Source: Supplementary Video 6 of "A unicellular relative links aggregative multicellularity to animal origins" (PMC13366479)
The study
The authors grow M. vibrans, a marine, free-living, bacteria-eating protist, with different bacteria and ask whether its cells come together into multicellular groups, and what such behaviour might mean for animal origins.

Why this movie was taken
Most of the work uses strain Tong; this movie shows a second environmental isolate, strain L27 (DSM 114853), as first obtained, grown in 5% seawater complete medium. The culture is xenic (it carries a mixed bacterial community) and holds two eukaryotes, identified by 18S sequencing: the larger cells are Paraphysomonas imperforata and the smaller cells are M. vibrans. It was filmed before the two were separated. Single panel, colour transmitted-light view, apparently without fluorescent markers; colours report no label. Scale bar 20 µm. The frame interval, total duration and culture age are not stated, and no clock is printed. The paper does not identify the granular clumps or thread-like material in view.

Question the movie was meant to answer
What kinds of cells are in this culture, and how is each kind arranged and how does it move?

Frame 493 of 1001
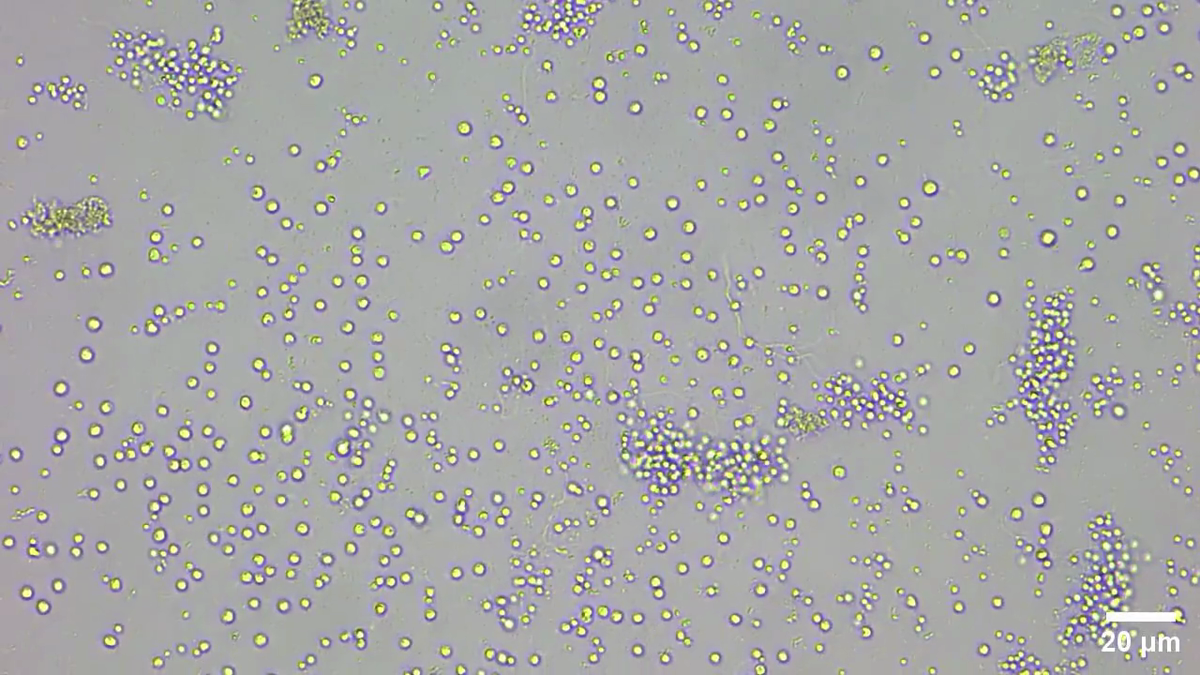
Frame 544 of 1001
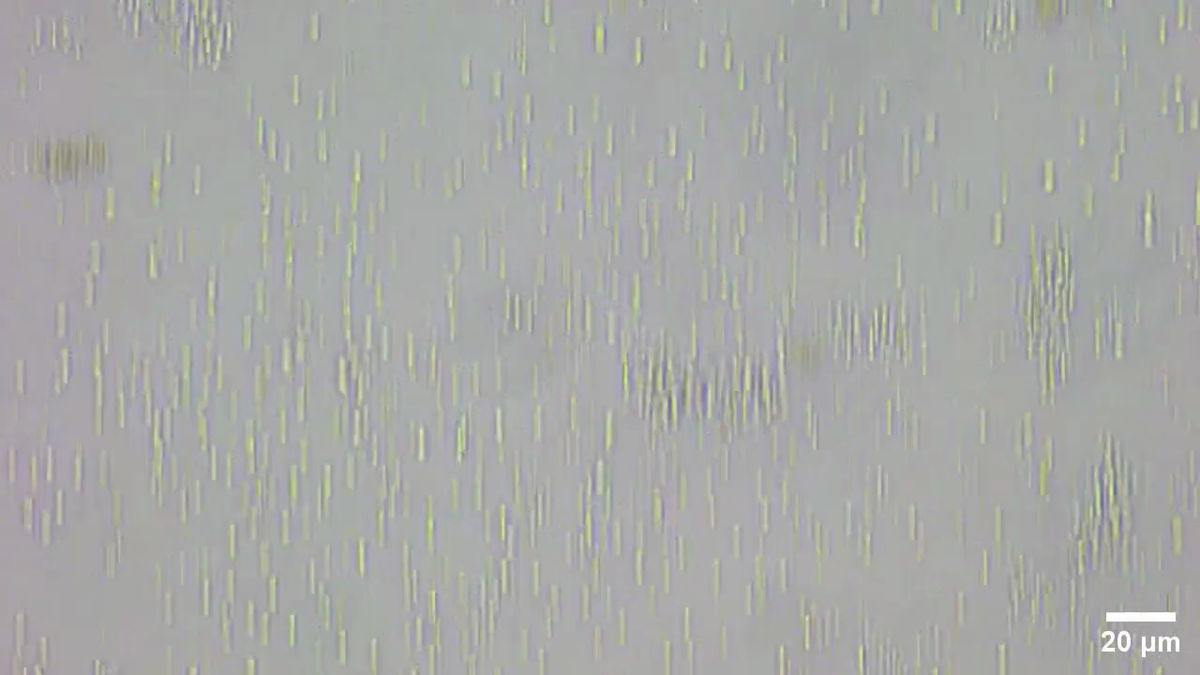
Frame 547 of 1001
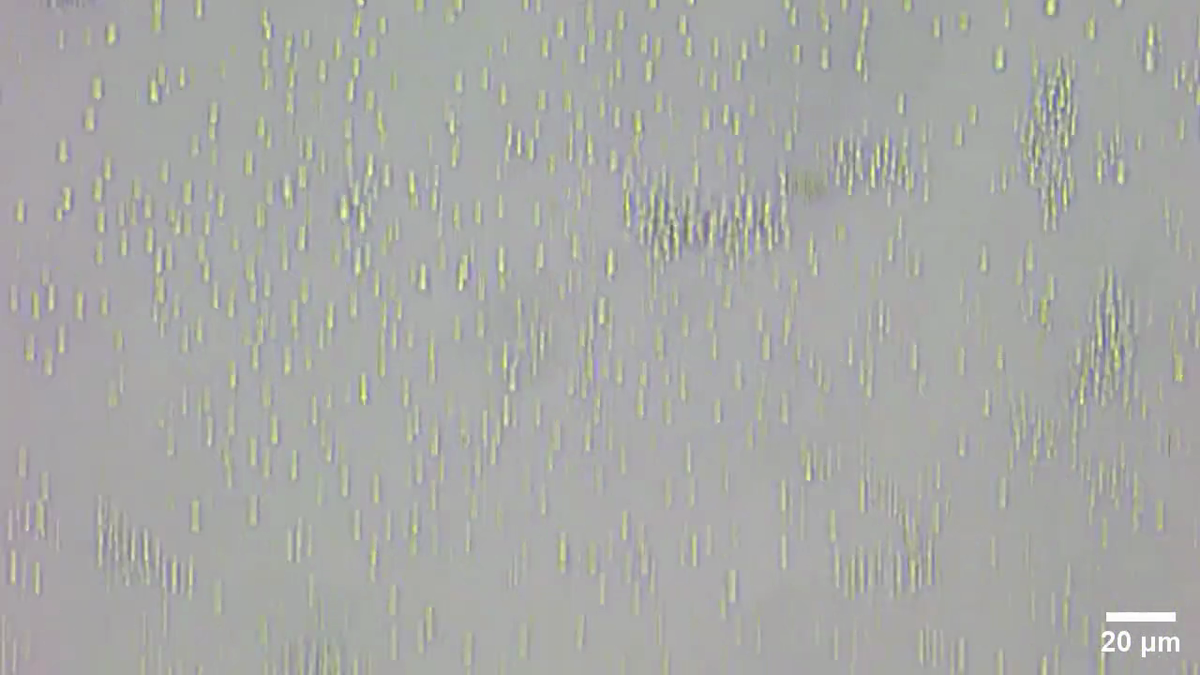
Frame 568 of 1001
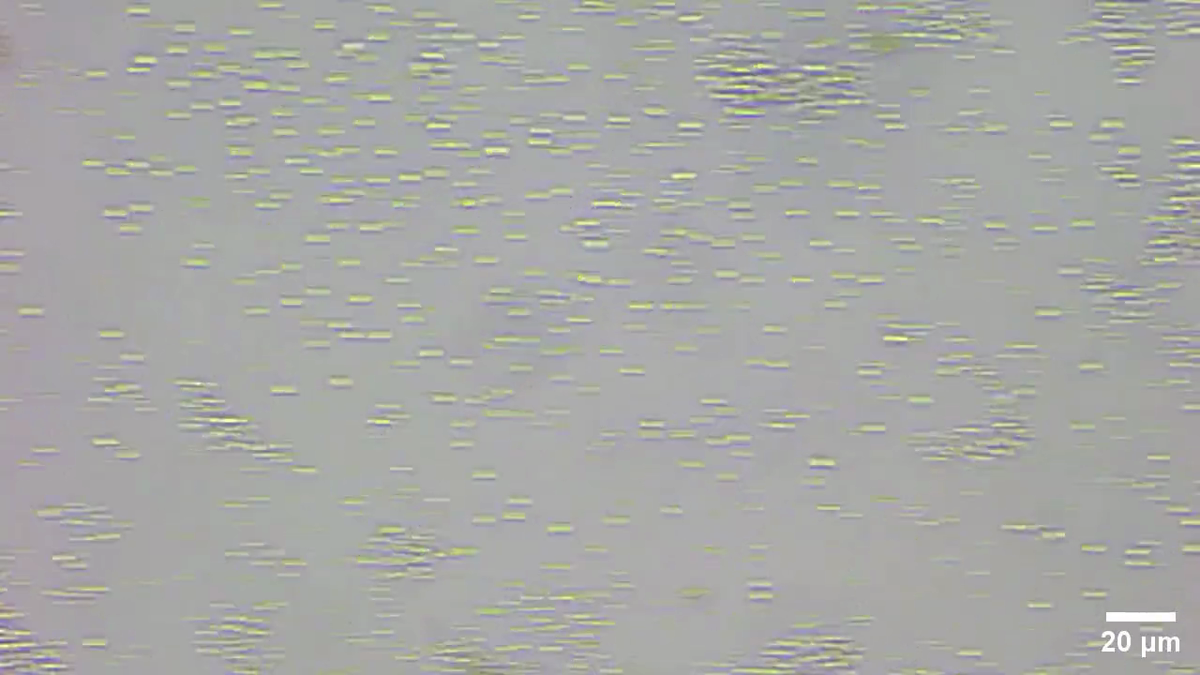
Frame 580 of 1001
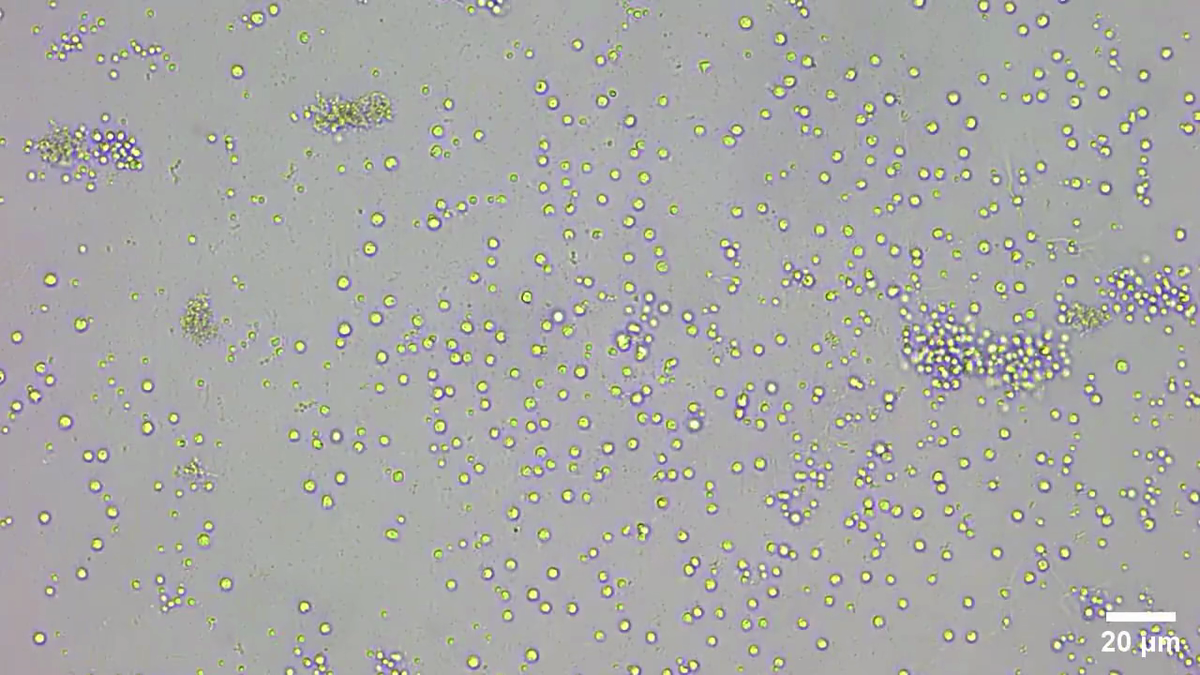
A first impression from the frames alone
Raised, blurred cells lie along the edges of heaps as well as within them. A simple pile should be tallest in the middle, yet pale, out-of-focus cells repeatedly appear along group margins, clearly at the elongated group in frames 493 and 821, and they hold position through frames 850-874. This suggests overhanging edges, peripheral cells held off the bottom by matrix or cell extensions, or late arrivals loosely attached at the rim. The earlier notes cited these cells only as evidence for stacking. Overlap with bright halos could mislead.

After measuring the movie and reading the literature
Raised rim cells on one flat-topped cell heap
In one heap of small protist cells, 15 of 31 cells at the edge sit above the dish floor, but so do 11 of 18 in its middle, so ordinary uneven stacking is the likelier reading; whether the edge overhangs could not be tested.

The decisive test, a calibrated z-stack showing what lies beneath rim cells, cannot be run on this movie. What can be tested is rank of height: the operator racks the focus while the elongated heap of frames 493 and 821 stays in view, and floor cells turn dark before higher cells do.

By that test the pale rim cells of this heap are raised. At frame 745, 15 of 31 rim cells are still bright, against 34 of 827 cells away from groups, and they sharpen at frames 737-743 while nearby floor cells are dark. Halo alone would not do this.

The claim that this defies a simple pile is weaker. In the same heap 11 of 18 deep cells are raised (p=0.55 against the rim) and height shows no trend with depth (rho -0.06). In a second field, six groups pooled have 172 of 275 core cells raised and 67 of 161 rim cells: the expected dome, clear in four groups, tied in one, and resting on one core cell in another. Three other groups in the heap's own field have 0-11% of rim cells raised.

Several measurements lean the other way. With a stricter height cut, the heap has 42% of rim cells and 22% of core cells. At the farthest focus of the second field some groups keep a few more bright cells at the rim than in the core, others do not. Pale cells exceed the core at the rim at frames 851 and 873, though the middle ring has about as many. Six of 15 raised rim cells lie 5.9-6.8 µm in plan from the nearest clear floor cell. Crowding makes core cells harder to rank, so these neither establish nor exclude a raised edge.

Jitter of raised and bottom rim cells is alike (0.016 and 0.015 µm per step), but the time scale is unknown, so this does not separate firm from loose attachment.

I favour, at about 60%, a low, uneven stack whose upper cells reach the edge; an undercut margin is about 12-15%. The cause is untested. Filopodia joining aggregated cells, seen by the authors in strain Tong, are a possible support, not one seen here.

The source text I read measures aggregate area, not height; no figure files were available, including Extended Data Fig. 10p of L27. The nearest paper opened shows round Capsaspora aggregates in optical section and a mutant with less curvature against the floor. None of four other movies could test the point.

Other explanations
(a) True overhang of a group weakly attached to the floor. For: those 6 of 15 cells; the stricter cut; no bottom cells visible outside the right-hand column of the heap. Against: nothing resolves the space beneath; one heap; the pooled core excess. About 15%. (b) Cells held up singly by a stalk, threads or bacterial film. For: 34/827 off-group cells are also raised, and thread material is in view. Against: no support is seen under a rim cell; a Ministeria stalk is from memory and was not found in the PMC2346548 passages. About 12%. (c) Optics alone (halo, tilt). Against: cells sharpen in another plane and neighbours differ. About 5%; crowding may still shift the rim/core comparison. (d) Loose late arrivals. Jitter does not separate them and no arrival was seen; not excluded. About 5%. (e) Larger Paraphysomonas cells with higher centres: may supply part of the 4% background; about 3% for the rim.

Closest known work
PMC9170242 (opened, passages): optical sections of Capsaspora aggregates on low-adherence plates; wild type is round, and coYki mutants are less curved relative to the substrate. Same: profile of a filasterean aggregate on a floor. Differs: species, induction, true 3D imaging. Left as new: only a focus-rank description of raised rim cells in one M. vibrans heap. PMC13366479 (source, opened): area and SEM. PMC2346548 (opened, passages): slender tentacles of Ministeria, no aggregate shape. PMC3870316, PMC10959527, PMC13171883: seen in search, not opened.

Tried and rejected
First detections counted bright halo rings of dark cells as raised cells; replaced by detection at frame 765 with frame-wise alignment. Colour as height proxy: weak. Jitter as a test of looseness: uninformative. Frames 673-723 too defocused to rank. Overhang/wetting search: nothing relevant.

